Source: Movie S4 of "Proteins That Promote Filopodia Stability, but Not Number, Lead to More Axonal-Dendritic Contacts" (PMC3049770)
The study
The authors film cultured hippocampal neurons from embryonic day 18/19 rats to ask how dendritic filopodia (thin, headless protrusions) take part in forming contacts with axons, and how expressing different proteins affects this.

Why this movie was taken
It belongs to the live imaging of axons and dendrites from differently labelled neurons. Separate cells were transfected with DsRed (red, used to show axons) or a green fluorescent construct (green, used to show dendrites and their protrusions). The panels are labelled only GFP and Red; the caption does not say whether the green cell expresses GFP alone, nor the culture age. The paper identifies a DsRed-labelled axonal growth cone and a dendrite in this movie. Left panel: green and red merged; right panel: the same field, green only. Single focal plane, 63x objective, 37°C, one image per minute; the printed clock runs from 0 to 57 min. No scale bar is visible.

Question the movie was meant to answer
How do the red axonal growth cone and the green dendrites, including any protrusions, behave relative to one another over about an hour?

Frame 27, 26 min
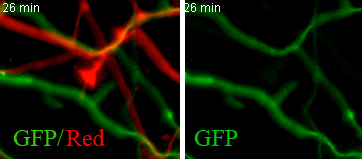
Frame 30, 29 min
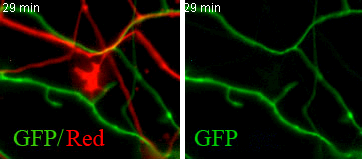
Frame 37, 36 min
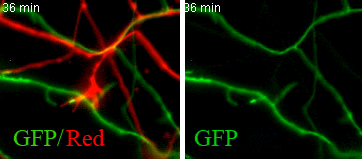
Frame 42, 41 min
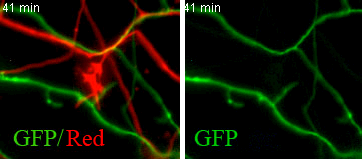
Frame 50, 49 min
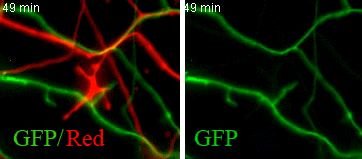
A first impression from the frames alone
Delayed, repeated dendritic protrusion from one stretch of shaft after growth-cone arrival, on both faces. Seen: an axonal filopodium first overlaps the shaft at frame 27. GFP bulges appear about five minutes later (frame 32), followed by short-lived fingers and bumps from the same stretch (around frames 33-38, 40, 43, 46, 48, 56, 58). Some face the cone. Others arise on the opposite face, where the axon had to cross the shaft to be near them. Nearby shaft stays mostly smooth. Inference: contact may create a local, re-excitable actin site that is not aimed strictly at the partner. Alternatives: a pre-existing hotspot (a faint bulge was already there at frame 1), pulling by axonal filopodia, or better detection after focus sharpens at frame 30. The finger at frame 40 without a DsRed filopodium along it weakens pure pulling. One site in one cell cannot show cause.

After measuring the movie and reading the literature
Dendrite sprouts repeatedly where a growth cone lands
At one site in one filmed neuron, a short piece of dendrite that showed no comparable finger in 26 minutes began, about five minutes after an axon's growing tip first overlapped it, to push out brief fingers on both its sides; whether the axon caused this is untested.

Cause cannot be tested here: the film holds one growth-cone arrival at one dendritic site, and none of the four other movies opened shows another. What follows is a description of that one case.

Dendrites in young hippocampal cultures put out thin fingers that search for axons. Here an axonal growth cone comes to a dendrite and first overlaps it at frame 27. The movie is refocused at frame 30, an obvious trap, since blur hides small fingers. But frames 30 and 31 are sharp and the site is still quiet; fingers start at frame 32. From then on protrusion exceeds threshold in 20 of 27 frames, against 0 of 26 before overlap, with thresholds taken from the earlier frames. The near face is active at frames 32-35, 43, 46, 47, 49, 51, 52 and 56, the far face at 36-41, 48, 53 and 58. Blurred to match the earlier frames, the peaks remain about three- to fivefold higher. The typical far-face value, however, hardly changes: the difference lies in episodes. Red leak is about 3% and cannot make these fingers.

Several results limit the first reader's inference. The site was not blank: a small lower-face bulge is visible at frames 1-3 and 12-16. Overlap was not sufficient: red lay over the neighbouring right-hand stretch in 11 of 29 frames without sprouting, although its exposure was not matched. Red and green do not track each other minute by minute. Simple pulling does not explain everything, because the longest far finger, at frame 40, has no red along its outer part. But at frames 36-38 and 58, and on the near face, red and green run together, so templating may contribute.

I favour a local rise linked to the visit at a predisposed spot (about 50%). Coincident firing of a hotspot is the main rival (about 30%): Movie S1 shows vigorous clustered sprouting away from the labelled axon, and Movie S2 a many-fingered branch point beside an axon. Physical contact, actin and re-excitability are inference.

The source paper's legend already says the cone 'stimulated the growth of a dendritic filopodia', while its text says such events were too rare to assess. The passages read and the figures viewed do not give the delay, repetition, both faces or the smooth neighbouring stretch; Figure S2 was unavailable. Actin patches that seed dendritic filopodia and local calcium as a trigger are published. This is one more case of a known kind, useful mainly as a design for scoring many arrivals against matched untouched shaft.

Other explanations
1. Pre-existing hotspot firing by coincidence, or driven by an unlabelled neurite, about 30%. For: bulge in frames 1-3 and 12-16; bursts in S1. Against: 0 of 26 frames with a finger, then 20 of 27. One site cannot exclude it.
2. Pulling or templating by axonal filopodia, about 16% as main cause; likely a contributor. For: near fingers lie in red (mean 72-134 in most), and far fingers at 36-38 and 58 run beside red filopodia. Against: at frames 39-41 mean red along the outer far finger is 0-3, and the finger's direction swings; long axonal filopodia at frames 50-56 carry only leak-level green along most of their length. Red and green may not be simultaneous within a minute, so a brief earlier pull cannot be excluded.
3. Focus change revealing existing fingers, about 2%. Against: quiet sharp frames 30-31, similarly sharp frames 1-3, blur-matched test.
4. Red leak into green, about 1%: leak is 3%, and the frame 40 finger has no red.

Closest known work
PMC3049770 (opened; source), the nearest: same event, one stimulated filopodium stated. Left as new: only the description of timing, repetition, two-sidedness and an unresponsive neighbouring stretch, at n = 1 site.
PMC4381785 (opened, passages): actin patches precede 89% of exploratory dendritic filopodia in hippocampal neurons, with nodes at the surface; same kind of local initiation site, no axon arrival in the passages read.
PMC4559444 (opened, passages): commentary linking local calcium, Cobl and actin patches to dendritic filopodia and suggesting axonal glutamate as a trigger; no growth-cone visit in those passages.
PMC4542315 (abstract only): axonal glutamate acts on dendrites before contact; arbor complexity, not local fingers.
PMC9728994 (abstract opening only): presynaptic contact shapes dendrite outgrowth in Drosophila; a longer-term effect.
PMC3788765 (abstract only): dendritic filopodia contacting each other.

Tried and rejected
Rejected as causes: focus change (blur-matched test), red leak (regression; finger without red), splices, repeats, drift.
Went against or did not help: zero-lag correlation of red and green near zero; near-face correlations about -0.4 at lags -5, -4 and -2, and far-face -0.67 at lag 3, not interpreted because there are few events and a trend. Far-face median little changed. Far excess at frame 32 below the pre-overlap maximum.
Upper dendrite as a second growth-cone test: smooth in sampled frames 1-8 while the cone lay along it, but it already ran with a red axon; weak evidence, and if anything against contact being generally sufficient.
No micrometre values: no scale bar. Movies S5 and S7 (other constructs) not opened.

